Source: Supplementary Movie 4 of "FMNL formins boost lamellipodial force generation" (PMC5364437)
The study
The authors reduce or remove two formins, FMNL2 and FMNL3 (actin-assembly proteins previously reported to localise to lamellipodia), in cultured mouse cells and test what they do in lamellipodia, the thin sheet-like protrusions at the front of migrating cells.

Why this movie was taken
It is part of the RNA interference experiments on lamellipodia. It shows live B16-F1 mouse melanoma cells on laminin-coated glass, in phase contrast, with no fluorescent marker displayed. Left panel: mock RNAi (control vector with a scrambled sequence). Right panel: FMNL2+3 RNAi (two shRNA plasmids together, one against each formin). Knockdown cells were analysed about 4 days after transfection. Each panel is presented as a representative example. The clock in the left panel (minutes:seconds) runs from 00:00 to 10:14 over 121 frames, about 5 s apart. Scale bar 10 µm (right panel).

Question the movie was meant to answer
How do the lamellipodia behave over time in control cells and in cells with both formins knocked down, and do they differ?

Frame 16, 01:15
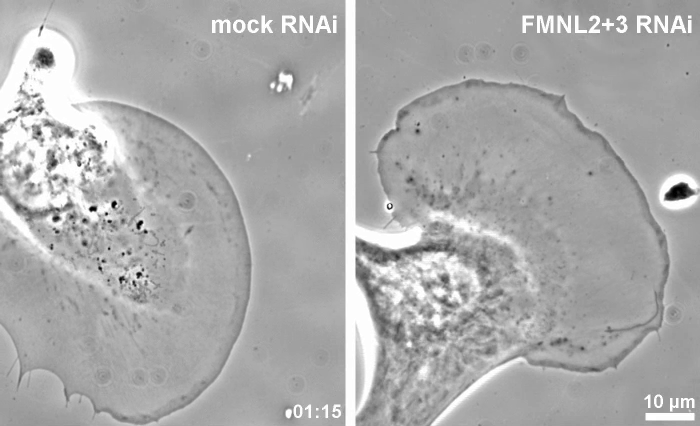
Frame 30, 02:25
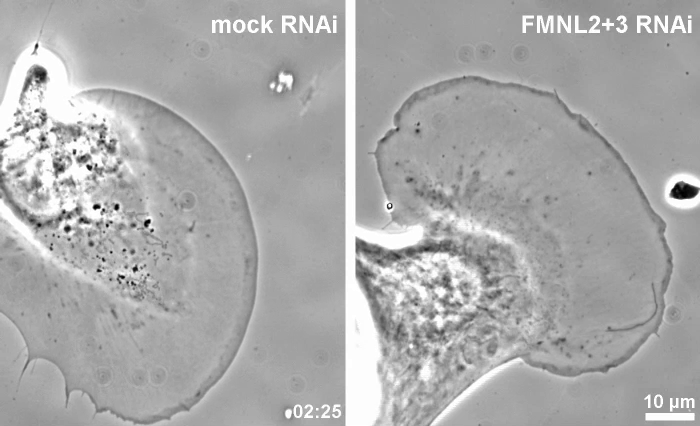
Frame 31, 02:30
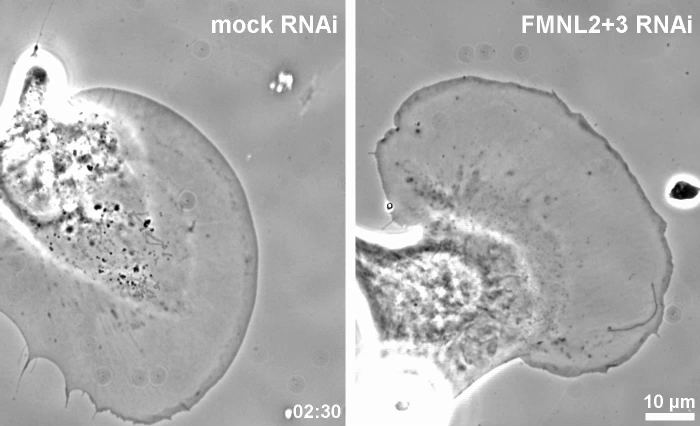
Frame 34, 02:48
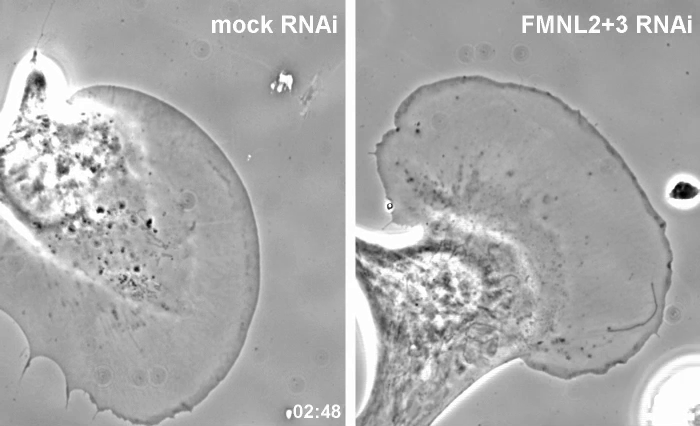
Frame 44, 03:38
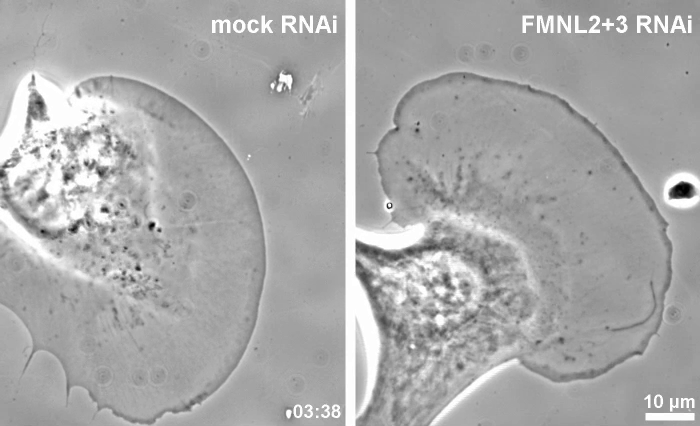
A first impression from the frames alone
Edge points travel a long way along the rim in one direction on a front that barely advances. Seen: a point on the upper front by about frame 14-16 tilts, flattens into a step and slides roughly 20-30 µm along the rim to the top. At least one more step follows the same route (about frames 80-121). All those I could follow go toward the top, while a late point at the leading part stays nearly in place. The upper front gains only about 3 µm over the movie, so differential edge advance alone does not easily explain the sliding. Established: in other cells, rearward flow can carry tilted actin bundles sideways along the edge. Inference: FMNL2/3 loss may leave bundles or folds tilted instead of perpendicular. Alternatively, a lateral protrusion wave, or a handed actin flow, may run along this edge. The shared direction makes it more than random edge roughness.

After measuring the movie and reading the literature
Steps slide along the cell's front edge
In one melanoma cell depleted of two actin-building formins, three small steps slid 17 to 30 micrometres sideways along a front that advanced only about 3 micrometres; sideways slides were also seen in two of three control cells, so they are not special to the depleted cells.

What was not tested comes first. This movie has no actin label, and I did not measure actin flow or relate tilt to speed across many bundles. The cause of the sliding is therefore inferred.

What is seen is clear. On the upper front of this one knockdown cell, 3 of 3 tracked steps slide toward the top: 28 µm in 7.7 min, 30 µm in 7.2 min and 17 µm in 4.9 min. The edge beneath advances about 3 µm in the whole movie. Debris stays put. The tracks used hand-picked waypoints; a waypoint-free correlation agrees where steps cross, but some other zones and times gave the opposite sign.

The direction is not shared around the cell. Over the whole rim, 5 of 8 tracks go toward the top and 3 go the other way. Nor is sliding special to the knockdown. The neighbouring mock cell has two slides, 14.6 and 9.5 µm, on its lower flank, though none on its smooth upper front. Across four movies, 6 of 7 cells show sliding: 3 of 3 knockdown, 2 of 3 mock and 1 of 1 expressing FMNL3-EGFP.

In the labelled movies, all three sites inspected closely have a tilted actin bundle: Movie 6 knockdown, with its tip moving about 7.7 µm/min, Movie 5 knockdown and Movie 5 mock. Two further sliding tracks were not checked, and the Movie 5 knockdown slide starts at a bleach border. Nine of nine near-perpendicular bundles in the Movie 6 mock drift at 0.8 µm/min or less. These fit the published behaviour of tilted bundles carried along an edge in fibroblasts (PMC7296148). Yet only one of the three upper steps here has a clear spike, so a travelling protrusion wave, also published (PMC3914813), remains a serious rival.

The source paper reports irregular protrusion and fewer microspikes, and its kymographs use single lines. It might have counted passing steps as fluctuation. Against this, its own example of a fluctuating cell shows mostly local flicker and only one clear slide, so I rate that reading low. Several related figures were not opened. Overall: real and well measured, in one cell; a known kind of behaviour, neither handed nor specific to formin loss.

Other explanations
1) Lateral protrusion wave (V-state or lateral membrane wave), about 0.3. For: paired advance and retraction bands at steady speed; travel both ways; 2 of 3 upper steps lack a clear spike. Against: 3 of 3 inspected actin sites show a discrete tilted bundle. No test run here separates them in the main movie; both may act.
2) Handed (chiral) flow, about 0.03. Against: 5 of 8 versus 3 of 8 tracks in opposite directions in one cell; opposing tracks in both Movie 5 cells. For: 2 of 2 mock tracks in the main movie go toward the top, but 2 is too few.
3) Happens only with FMNL2/3 loss, about 0.02. Against: 2 of 3 mock cells and 1 of 1 FMNL3-EGFP cell slide. Longer travel in knockdown cells is untested: 28-30 µm against 14.6 µm at most in one mock cell.
4) Unequal edge advance alone, about 0.04. Against: 17-30 µm lab displacement in 3 of 3 upper steps with about 3 µm advance.
5) Drift or tracing artefact, about 0.01. Against: static debris; steps visible in raw frames.

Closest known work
Nearest: PMC7296148 (opened by passages): lateral drift of tilted actin bundles in disk-shaped fibroblasts, by circular phase kymographs, with angle and retrograde flow; slower flow, slower drift; actin folds change bundle angle. It cites Oldenbourg 2000 (growth cones) and Svitkina 2003 (mouse melanoma, bundles moving laterally and fusing), neither opened. Same: tilted bundles carried along the edge. Left as new: only the setting, that is edge steps travelling 17-30 µm on a slow FMNL2/3-depleted B16-F1 front (3 steps, 1 cell).
PMC3914813 (opened by passages): describes bulges travelling laterally in different directions (V-state) and lateral membrane waves. Same: sideways edge features. Different: wave model, other cells.
PMC7239657 (not opened; abstract opening): Ena/VASP loss in B16-F1. PMC5206285 (not opened; abstract opening): model with lateral flow of filament ends.

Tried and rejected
Polar tracing failed on the mock upper flank. First straightened pass had sticky plateaus, refined in a check. Greedy ridge tracking lost step B and gave shorter travel for A (12.3 µm) and the mock tracks (10.9 and 4.3 µm); minimum-cost paths with waypoints replaced it. Lag correlation in a check was capped at 3.8 µm/min. Bundle detection in a check failed on the panel gap, redone in a check. Movie 5 lag correlations are weak (knockdown r mostly 0.2-0.4) and distorted by bleaching at about 10-18 s, so they are not used. Mock upper edge after about frame 105 is mis-traced and ignored. Handedness and knockdown-only reading rejected.

